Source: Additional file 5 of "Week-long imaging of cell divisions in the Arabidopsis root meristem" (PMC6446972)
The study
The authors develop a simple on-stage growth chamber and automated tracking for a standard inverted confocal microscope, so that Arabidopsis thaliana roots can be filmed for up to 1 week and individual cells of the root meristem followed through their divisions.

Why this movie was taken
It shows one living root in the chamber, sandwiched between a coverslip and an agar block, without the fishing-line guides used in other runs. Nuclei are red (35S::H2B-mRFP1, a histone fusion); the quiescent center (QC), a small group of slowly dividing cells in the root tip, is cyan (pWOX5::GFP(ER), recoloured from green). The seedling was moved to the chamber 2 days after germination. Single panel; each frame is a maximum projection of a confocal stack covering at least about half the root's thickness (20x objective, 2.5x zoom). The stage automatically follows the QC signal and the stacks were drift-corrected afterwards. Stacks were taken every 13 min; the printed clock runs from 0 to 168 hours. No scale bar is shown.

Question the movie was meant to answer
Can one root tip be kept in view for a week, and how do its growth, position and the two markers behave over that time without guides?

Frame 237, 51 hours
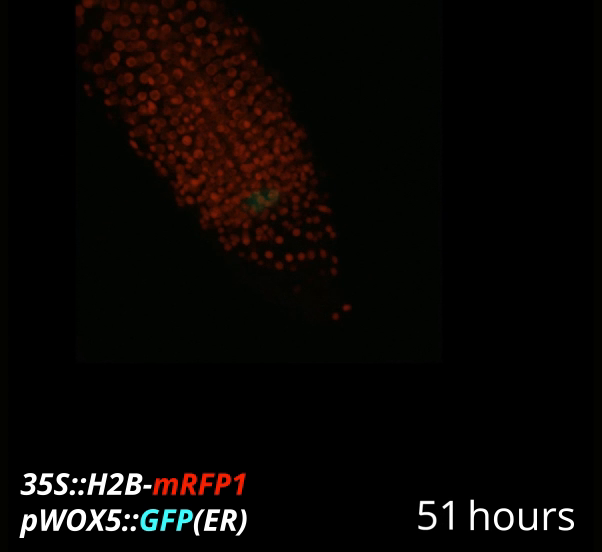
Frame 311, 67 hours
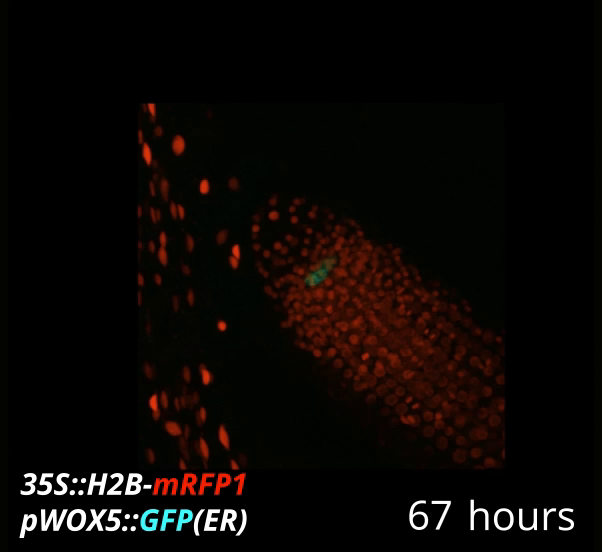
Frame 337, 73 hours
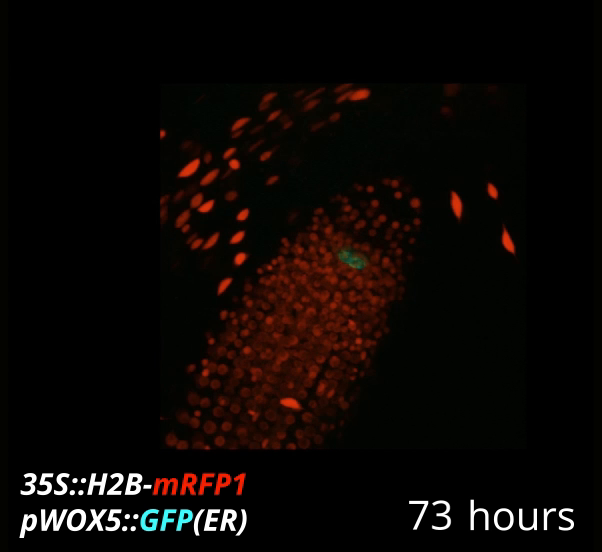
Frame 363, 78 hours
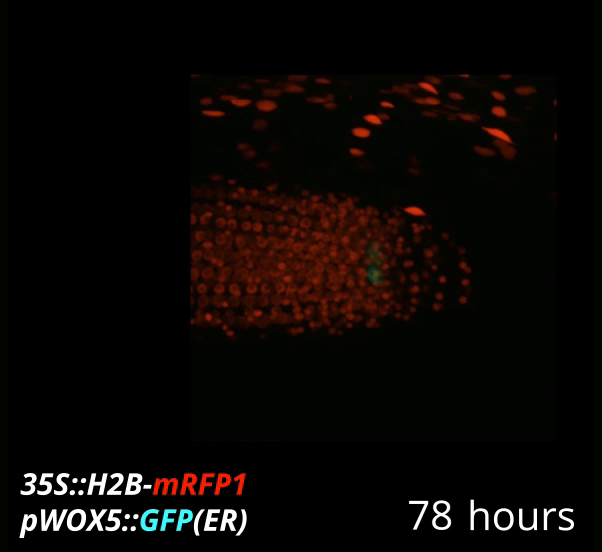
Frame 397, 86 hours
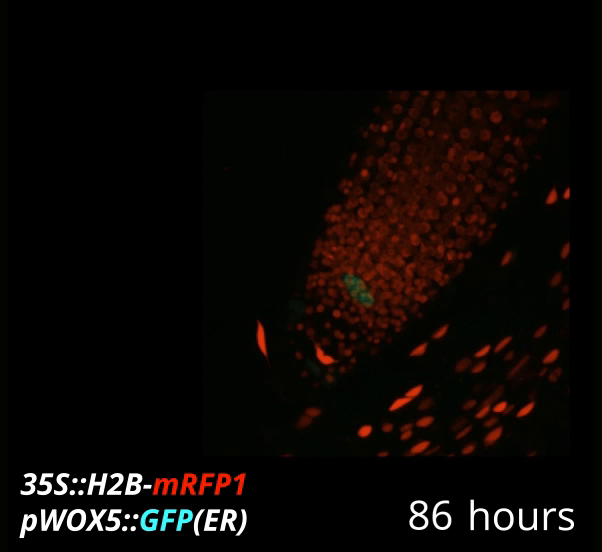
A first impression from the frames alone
The coil tightens: angular pace holds roughly steady while forward growth halves. In the frames the tip returns to nearly the same heading at about 46, 77, 102, 124 and 146 h, and to the opposite heading at about 62, 91, 115, 135 and 165 h. One full turn therefore takes roughly 20-32 h throughout. My notes put the advance at about 1.2, then 0.9, then 0.5 meristem widths per hour. Together these mean each loop contains less root than the last: an inward spiral, with older files curving tightly ahead by 137 h and hair nuclei on both sides at the end. Inference: bending rate may be paced by time rather than by length grown, so curvature rises as elongation slows. The simpler alternative is geometric: a root confined inside its own previous loop has to draw a smaller one. Both predict a spiral, but only timed bending predicts that the period survives a change in growth rate where there is no older loop.

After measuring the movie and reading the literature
A coiling root nests inside its own loops
One root filmed for a week without guides winds clockwise inside its own earlier loops, two successive laps each taking less root than the one before, which fits confinement by its older tissue better than a steady internal turning clock, although the cause was not tested and the pattern breaks down in the last lap.

A growing root tip leaves a trail of mature tissue. In this one root, pressed between glass and agar without guides, the tip curls round until it meets that trail and then keeps to its inside. This is what can be seen; why the coil tightens is inferred, since no root was slowed, freed or confined on purpose and no second coiled root was filmed.

The tip first turns right, left, then right again; after about 33 h it keeps turning clockwise, before any older root is in view. At about 66 h older nuclei appear. From 67 to 142 h they are on the outer side in 173 of 173 sampled frames. A path rebuilt from them shows lap two inside lap one, and 96% of lap three inside lap two.

The reader's growth numbers hold after 66 h: 1.2, 0.97, then 0.5-0.6 root widths per hour. Two of two lap-to-lap steps before 137 h shorten: 4989, 3763, 2583 px. The last lap is 2170 or 2760 px depending on how poor registrations are treated, so its shrinkage is undecided. Lap time is not steady: 27.4, 22.5, 20.9, 28.2 h.

Does a clock set the bend? One comparison says no: across three overlapping laps between 66 and 108 h, speed stays at 178-182 px/h while lap time and lap length both fall by about 15%. A fixed period predicts no change. But the first and last laps take nearly the same time at speeds of 182 and 77 px/h, which favours a clock, so that rival is reduced, not removed. Slow-growing, nutrient-starved roots on open agar turn less, which also argues against a clock, with nutrition confounded.

Confinement has its own failures. An exact root-by-root inset predicts losses of 1017 and 862 px per lap; the measured losses are 1226 and 1180. Turning does not follow the amount of tissue ahead moment by moment. The last lap leaves the nest, although its registration is weak. Registration cross-checks were mixed: good by direction in 168 of 233 steps, poor for wide two-step jumps.

Three fishing-line movies show no coiling. The paper states and pictures coiling but plots none of this; its mitosis and fluorescence plots end by 65 h. Coiling on horizontal agar is known. What is left is a lap-by-lap description of one root, and an unexplained slowdown that begins some 40 h after contact, unlike the steady population growth the paper reports.

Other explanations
Time-paced bending (reader's inference), about 12%. For: from first to last lap speed falls 58% (182 to 77 px/h) but lap time only changes from 27.4 to 28.2 h; log-log slope of turn rate on speed 0.31 in overlapping 24-h windows; unconfined clockwise turning exists. Against: lap time changes at constant speed; it dips to 21 h and returns; roots slowed by nutrient deficiency turn less on open horizontal agar (PMC7288464; nutrition confounds). A clock whose period drifts is not excluded.
Fixed curvature per length, about 5%. Against: lap length halves from 4989 to 2583 px between 66 and 137 h.
Intrinsic handed or gravity-driven coiling that itself tightens, with contact incidental, about 15%. For: clockwise before visible contact; right-handed coils are known. Against: laps 2 and 3 stay inside the older band. As a cofactor that starts the coil it is likely (about 70%, compatible with the main account).
Registration artefact, about 5% for the shrinkage to 137 h and about 50% for the shape of the last lap.

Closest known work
PMC6446972 (source, passages read): same root; coiling 'back in on itself' stated and a nested coil pictured; no time course.
PMC7288464 (opened, passages), nearest outside paper: Arabidopsis on horizontal plates in the dark makes right-handed coils, average 300-deg turn in 5 days on control medium and closed coils without nitrate; deficiencies that reduce growth reduce turning. Same: horizontal, one-handed, sustained turning. Differs: open agar, end-point angle, no successive laps.
PMC9187721 (opened, passages): roots on horizontal agar grow in circles; friction/buckling model. Differs: no confinement by an earlier loop.
Left as new: lap-by-lap time, length and speed for one self-confined root.
PMC3276130, PMC5286820, PMC11579438, PMC8153425, PMC11477179: search results only, not opened. The search was not exhaustive.

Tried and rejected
Withdrawn: the claim that each lap loses exactly 2*pi*pitch (a check used partial previous laps; a check with full laps gives 17-27% less than the measured drop). Withdrawn: uneven pace as evidence for confinement, because it is present before contact (CV 0.64). Steady pace within or across consecutive laps: rejected. Tissue ahead as predictor of turn rate: not significant. Earlier side counts included overlay text; recounted in a check. Wide skip-2 registration failed in most pairs outside 70-107 h. Absolute scale not available. Checks were script errors, rerun.

